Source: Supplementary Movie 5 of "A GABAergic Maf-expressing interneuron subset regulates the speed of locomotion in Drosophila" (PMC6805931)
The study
The authors study nerve cord neurons that express the Maf transcription factor Traffic Jam (TJ). They activate chosen subsets with the heat-gated channel TrpA1 and watch how freely moving larvae behave.

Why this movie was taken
It is the control for an experiment on TJ-expressing motor neurons. The opening card reads "CQ2-lexA, lexAop>>dTrpA1, 12h old L1, 23°C". CQ2-LexA drives in a subset of motor neurons, but the TrpA1 transgene is blocked by a stop cassette. The TJ-Flippase that would remove it is absent, so TrpA1 should not be expressed. A single first-instar larva is filmed in greyscale, with no fluorescent marker. In the paper's manual assay, larvae on a grape juice agar plate are watched at 23 °C, then at 31 °C, the temperature used to activate TrpA1. A 31 °C part may follow here, but only the 23 °C card was seen. No clock or scale bar is visible in the frames seen; frame interval and playback speed are not stated.

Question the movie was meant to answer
How does a control larva without TrpA1 expression move and hold its body under the assay conditions?

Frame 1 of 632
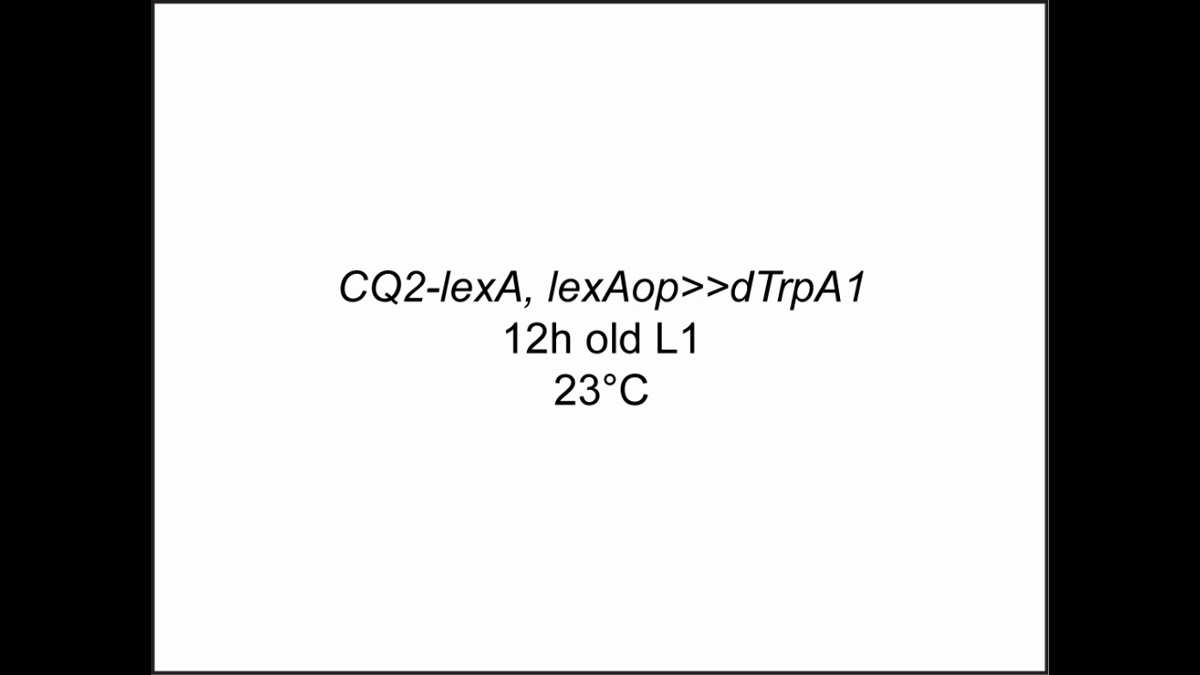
A *Drosophila* larva crawls by passing waves of muscle contraction along its segmented body. In each segment, motor neurons in the ventral nerve cord excite body-wall muscles through glutamatergic synapses. Central premotor circuits time their firing so that neighbouring segments contract in turn, usually from tail to head when the animal moves forward, while sensory feedback tunes the speed. The muscles pull against a soft cuticle and pressurised body fluid, so posture as well as propulsion depends on which motor neurons fire.

The experiment asks what happens when TJ-expressing motor neurons are forced to fire, and this animal is its control. CQ2-LexA is active in a subset of motor neurons; in other work, CQ2 lines label mainly U motor neurons, which innervate dorsal muscles. Without TJ-Flippase, the stop cassette should keep TrpA1 from being made. TrpA1 is a cation channel that opens with warming, typically above about 25 °C, so at 23 °C even leaky expression should depolarise these cells little.

Only the card giving the genotype, age (12 h first instar) and temperature is on screen, so the larva's posture and movement cannot yet be judged. I expect ordinary crawling, with pauses and turns.

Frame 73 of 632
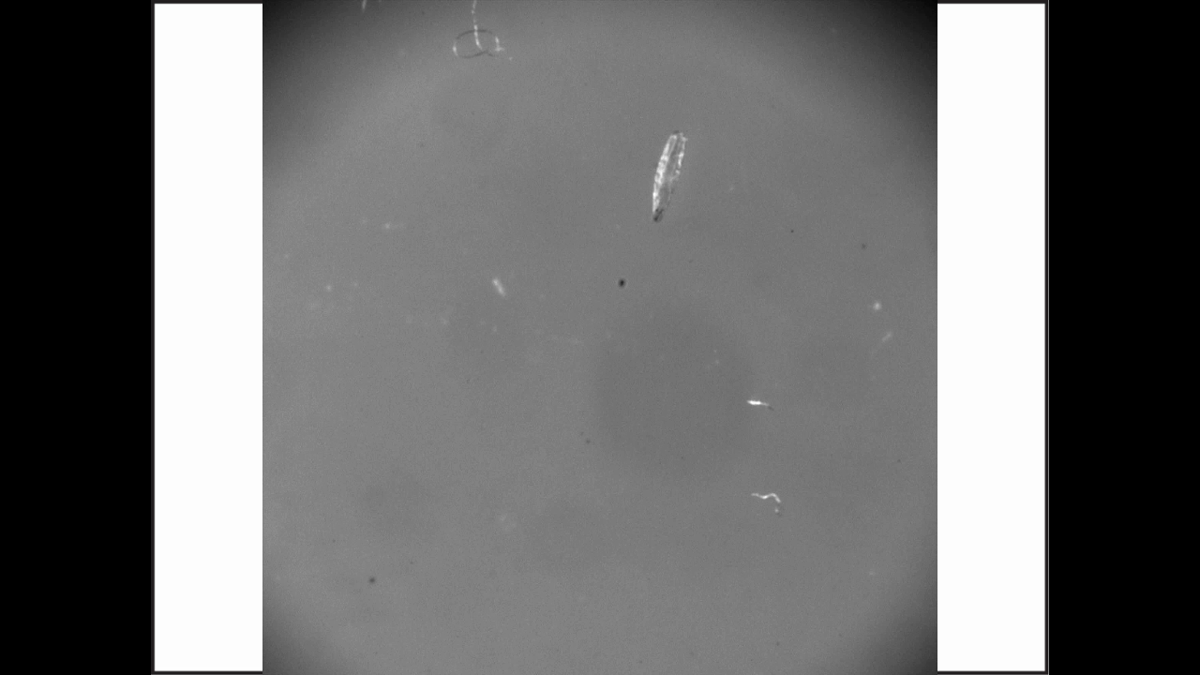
The larva lies straight and extended on the plate, with no sideways bend or obvious shortening, so the longitudinal muscles of its left and right sides are probably pulling about equally against the pressurised body fluid. Both ends appear to rest in line with the trunk. If the dorsal muscles supplied by U motor neurons were contracting together and continuously, I would expect the back to shorten and the head and tail to be drawn up. The lack of such a posture fits TrpA1 being absent or closed at 23 °C, although a view from above would hide slight lifting.

The narrower end carries dark structures that are probably the mouth hooks, which would make it the head. The bright lines along the body may be the air-filled tracheal trunks, though reflection from the cuticle could look similar.

This is the first view of the animal, so it shows posture only. Whether it is crawling or pausing cannot yet be told.

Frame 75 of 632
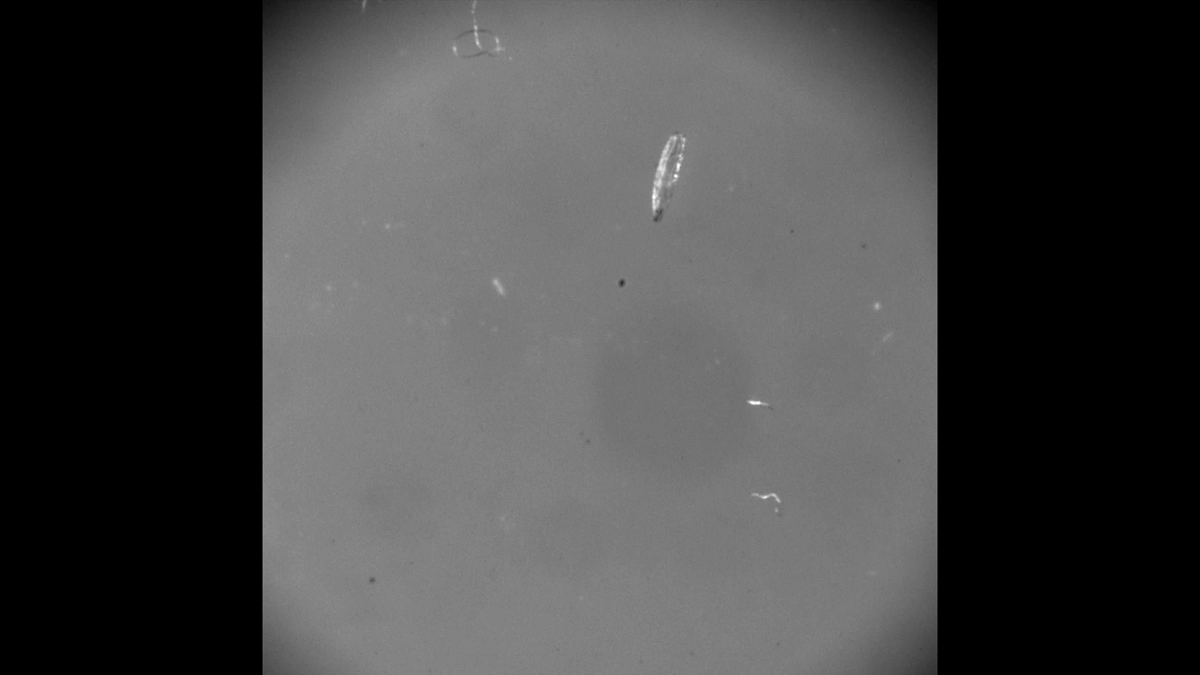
The larva has not visibly moved over these two frames: it keeps the same straight, extended posture, and both ends lie in nearly the same places on the plate. The reflections along its flanks differ slightly, which could mean a small shift of the cuticle over contracting muscle, but a change this small cannot be told from image noise and is not evidence of a contraction wave.

This does not show that the animal is pausing. In other work, a crawling wave in a first-instar larva takes on the order of a second or more, so if the frames are closely spaced, an active crawler would also look almost still here. The unchanged posture still gives no sign of forced dorsal muscle contraction, as expected if the U motor neurons lack TrpA1, but it says nothing yet about whether their rhythmic firing is normal.

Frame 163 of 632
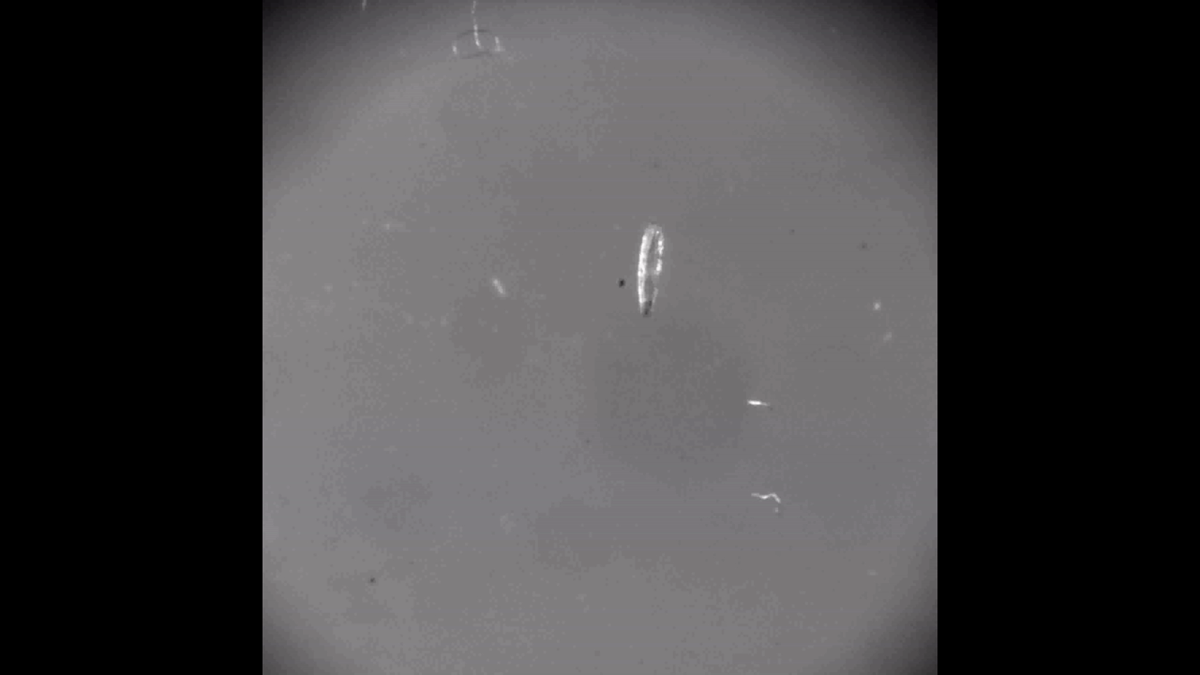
The larva is crawling forward in discrete strides, so its motor circuits are producing rhythmic, working propulsion. It advances about one body length in the direction of the dark-tipped end, which supports that end being the head. The head goes forward in four separate leaps, one about every 20 frames, and almost stands still between them. Each leap probably marks one tail-to-head wave arriving at the front, and it gains roughly a fifth of a body length. The even spacing means that the circuits launch waves regularly, with no skipped cycle or reversal.

The body stays extended while its heading swings gradually by roughly ten degrees. Slightly unequal contraction of left and right muscles in the front segments probably causes this mild steering; there is no sharp head sweep.

Regular strides with neither end visibly drawn up are what I would expect if the dorsal muscles take part in each wave rather than staying contracted. Motor neuron firing itself is not reported here.

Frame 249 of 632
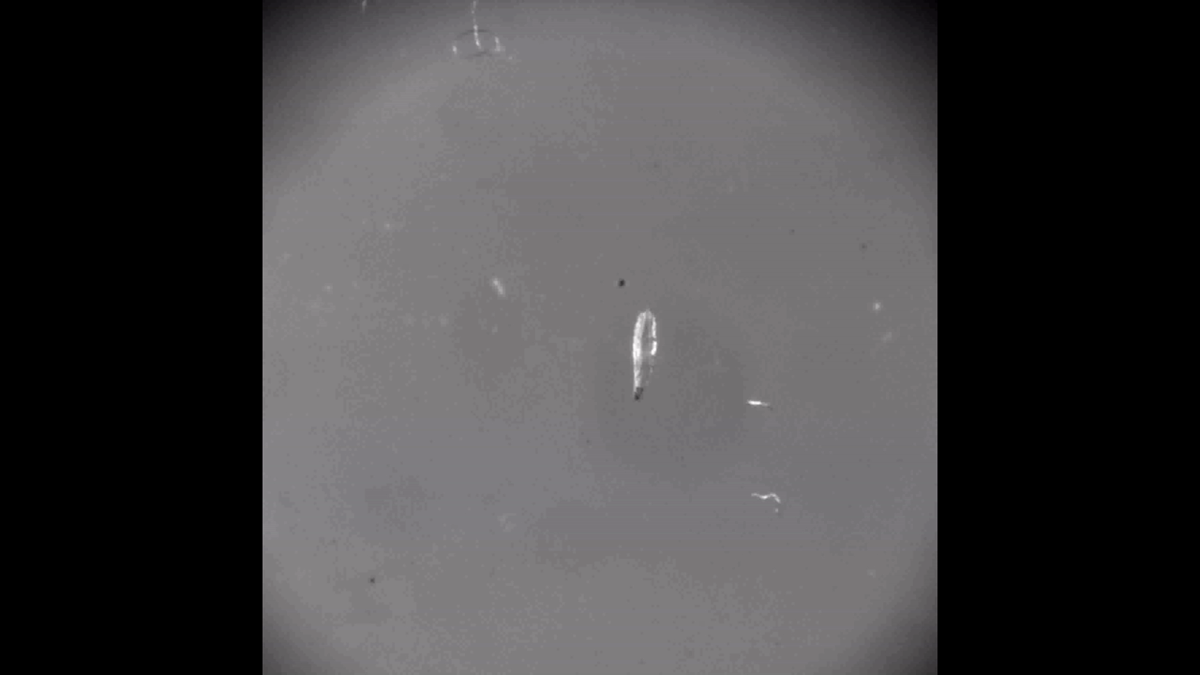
The larva keeps its stride rhythm, so its circuits are sustaining peristalsis rather than producing one short run. It covers another nine-tenths or so of a body length in five head leaps, again about every 20 frames and about a fifth of a body length each. The uneven progress is therefore the stride cycle itself: head and tail gain ground in bursts and hold between them, without a skipped cycle or reversal.

The front segments become narrow and drawn out with each leap, then shorten and broaden before the next, and they are drawn out now because a leap has just ended. They are probably stretched as longitudinal muscles there relax and body fluid is pushed forward. The head points slightly to one side, probably through a small left-right imbalance in those segments.

Overall body length changes only slightly within each stride, and the trunk stays nearly straight. The larva shows no lasting shortening or obvious lifting of its ends that would suggest continuous dorsal muscle contraction.

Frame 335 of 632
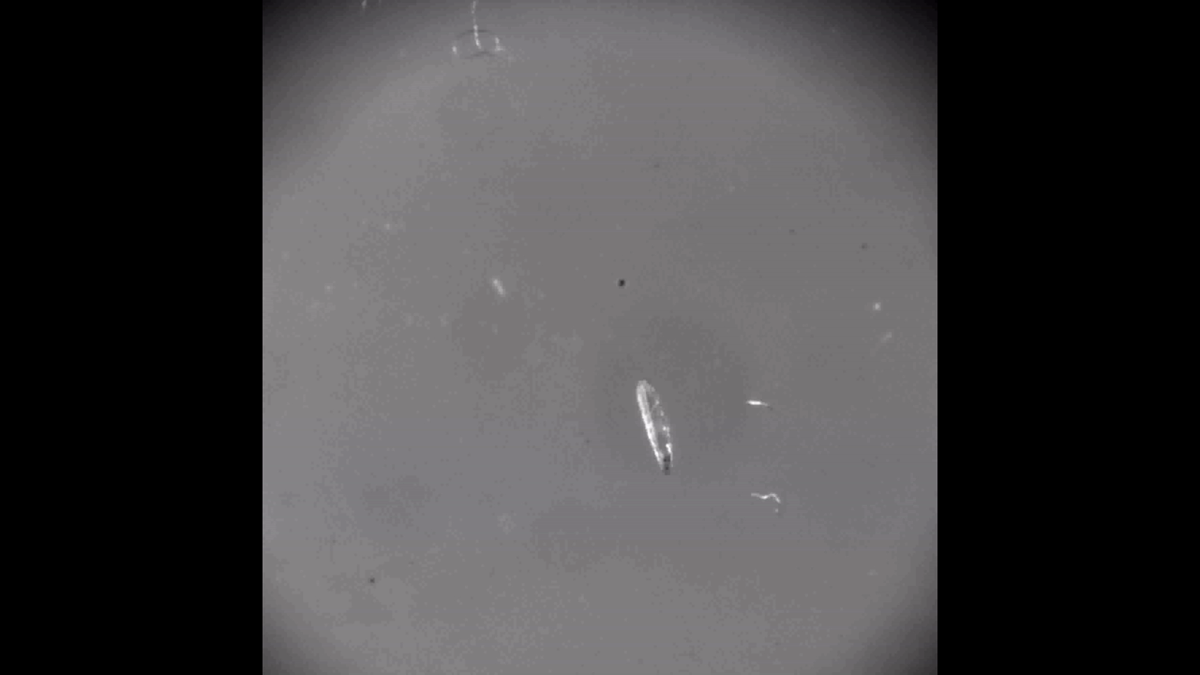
The larva interrupts its straight crawl to steer, then resumes forward peristalsis along a new heading. It first takes one more stride on its old course; then, within less than half a stride cycle, the head and front segments bend sharply to one side while the rear trunk stays nearly in line and the tail holds its place. Longitudinal muscles on the inside of the bend are probably contracting more strongly than their opposite partners. In other work, such head sweeps come from asymmetric contraction of anterior segments and alternate with peristalsis (PMC3156121).

The sweep delays the rhythm: the next full stride comes roughly 30 frames after the last, instead of about 20. The head does not swing back. Further strides then bring the trunk into line behind it, leaving the heading changed by just over 20 degrees after about 0.9 of a body length of progress. What prompted the turn cannot be told.

The bend is brief, one-sided and reversible, so this control larva can switch between turning and crawling. Continuous, bilateral firing of dorsal U motor neurons would not readily explain it.

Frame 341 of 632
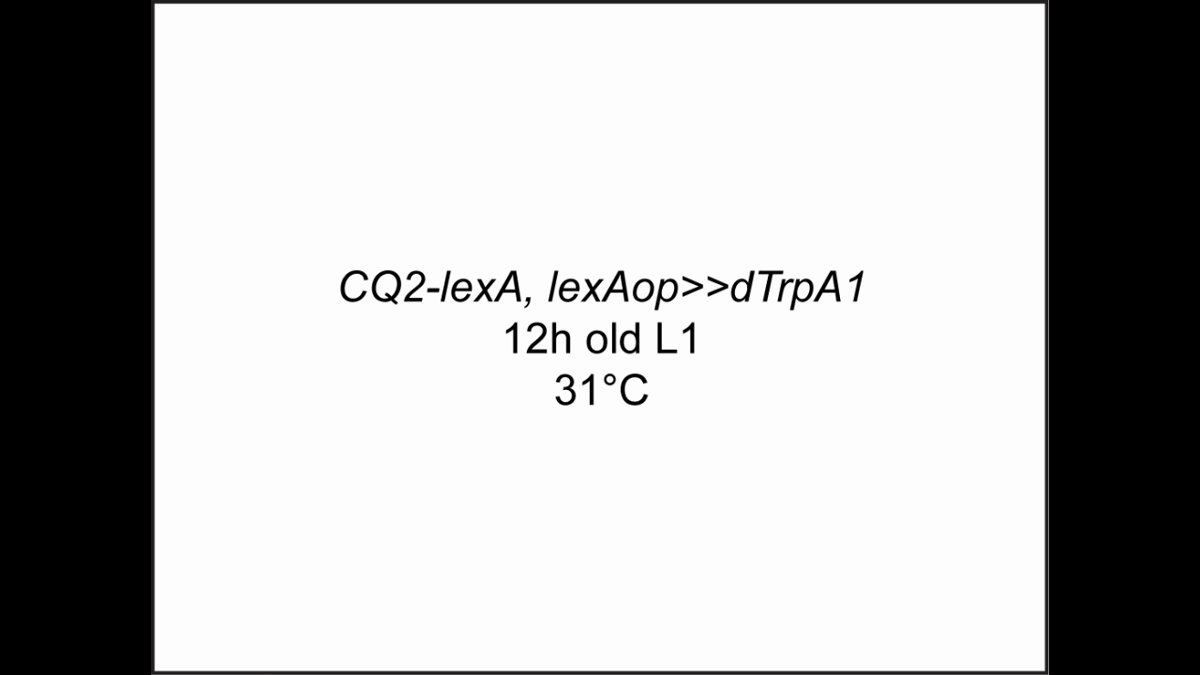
The control now moves to its decisive condition, 31 °C, where TrpA1 would be open in any motor neuron that made it. The card repeats the genotype and age and changes only the temperature; no larva is on screen, so its response to warming cannot yet be judged, nor whether this will be the same animal.

The normal crawling at 23 °C could not rule out leaky TrpA1, because the channel would have been mostly closed. At 31 °C, leak past the stop cassette could depolarise CQ2 neurons and, if strong enough, shorten the back and lift the head and tail.

Heat also acts without the transgene. In other work, warming speeds neural and muscle kinetics, and larvae sense it through their own thermosensory neurons, some using native TrpA1. I therefore expect continued crawling, probably faster and perhaps with more turning, without sustained dorsal contraction.

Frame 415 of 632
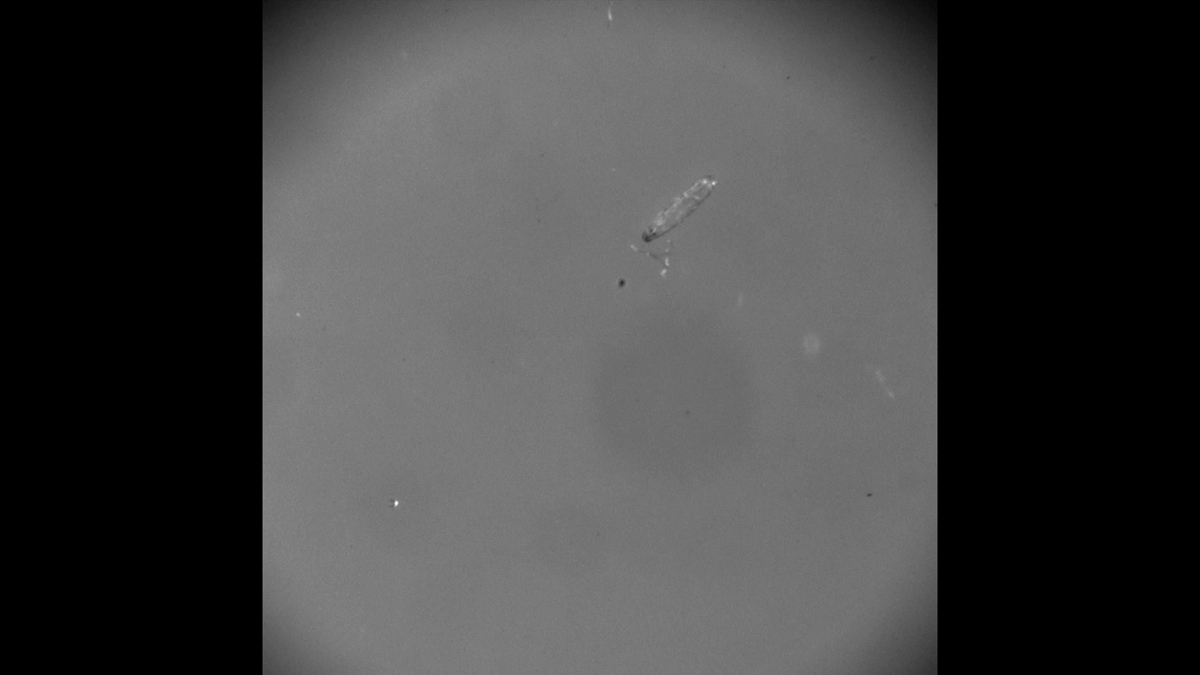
At 31 °C the larva lies straight and extended, with no sign that its dorsal muscles are locked in contraction. The trunk has no marked shortening or sideways bend, and both ends appear to lie in line with it. Strong, sustained firing of many motor neurons can change posture in this assay: in the study's movie of a larva with TrpA1 in all TJ neurons, the animal at 31 °C is short, broad and motionless. Posture is a weaker test for the CQ2 subset, because the companion larva that carries TJ-Flippase as well also stays extended at 31 °C. The straight trunk here therefore argues against a gross leak of TrpA1 but cannot show that the stop cassette is holding.

The dark structures at one end are probably the mouth hooks, marking the head, and the small bright points at the opposite end may be the posterior spiracles.

This is the first view of a larva after the temperature card, so it shows posture only. Whether the animal is crawling, and whether heat has quickened its waves, cannot yet be judged. It also cannot be told how long the larva has been warm.

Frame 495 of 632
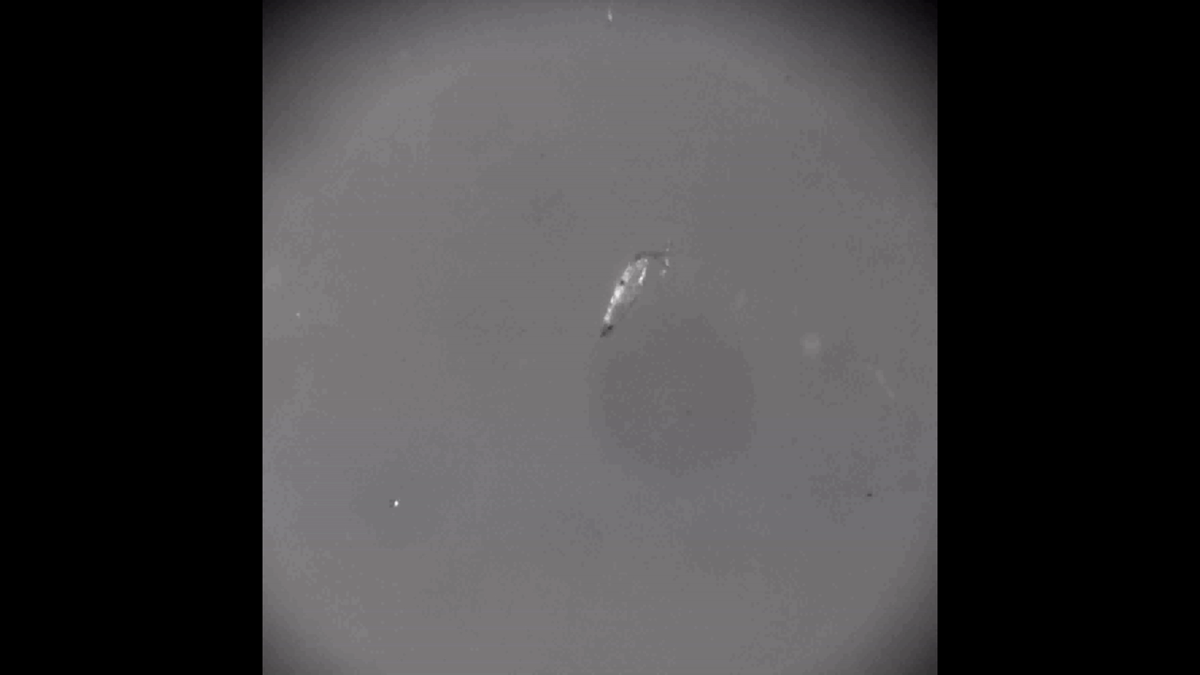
The larva takes a short step forward, recoils, turns its head aside and then crawls steadily, so it can still reverse, steer and propel itself at 31 °C. Its head first reaches a mark on the plate surface; the whole body then slips back by roughly a tenth of its length. The front segments next bend to the larva's left, if its back faces us, while the tail stays almost in place, probably through stronger longitudinal contraction on the inside of the bend. The recoil could be a response to touching the mark. Heat is another possibility, since in other work warming and head touch can both evoke brief backward movement in first-instar larvae (PMC3616270).

Regular strides follow, and the trunk straightens along a heading turned by about 20 degrees. Net progress is about 0.9 of a body length, nearly all of it after the turn. The head now leaps forward about every 12 frames, against about 20 at 23 °C, while each stride still gains about a fifth of a body length. If both parts play at the same rate, the larva is faster because its waves come more often, probably through warming of its central rhythm and muscles; heat-driven arousal or a different animal could contribute.

Neither end is visibly drawn up, which argues against strong, continuous dorsal contraction.

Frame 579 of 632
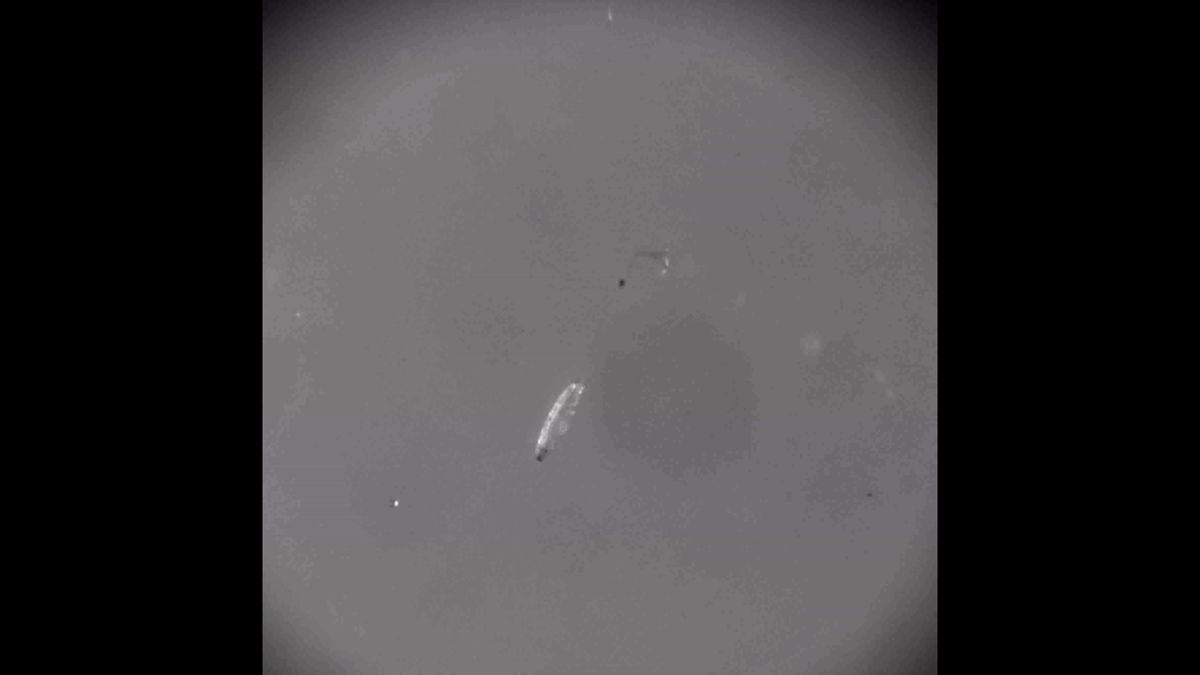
The larva sustains fast forward crawling at 31 °C, and it does so by raising the rate of its waves rather than lengthening its stride. It advances about 1.6 body lengths without a skipped cycle or reversal. The head makes seven clear leaps about 11 frames apart, each worth about a fifth of a body length, whereas at 23 °C the larva took strides of about the same size every 20 frames. That makes it about 1.7 times as fast per frame, if both parts play at the same rate. In other work, larval speed likewise follows stride frequency more than stride length (PMC10409504). Warming of central circuits and muscle probably shortens the cycle here, but heat-driven arousal could also do so.

The heading swings about ten degrees to the larva's right, then returns while the trunk curves gently, probably through small, changing left-right differences in longitudinal muscle contraction.

Body length varies little apart from the stride cycle, and neither end is visibly drawn up. This strengthens the case against continuous dorsal contraction in this animal.

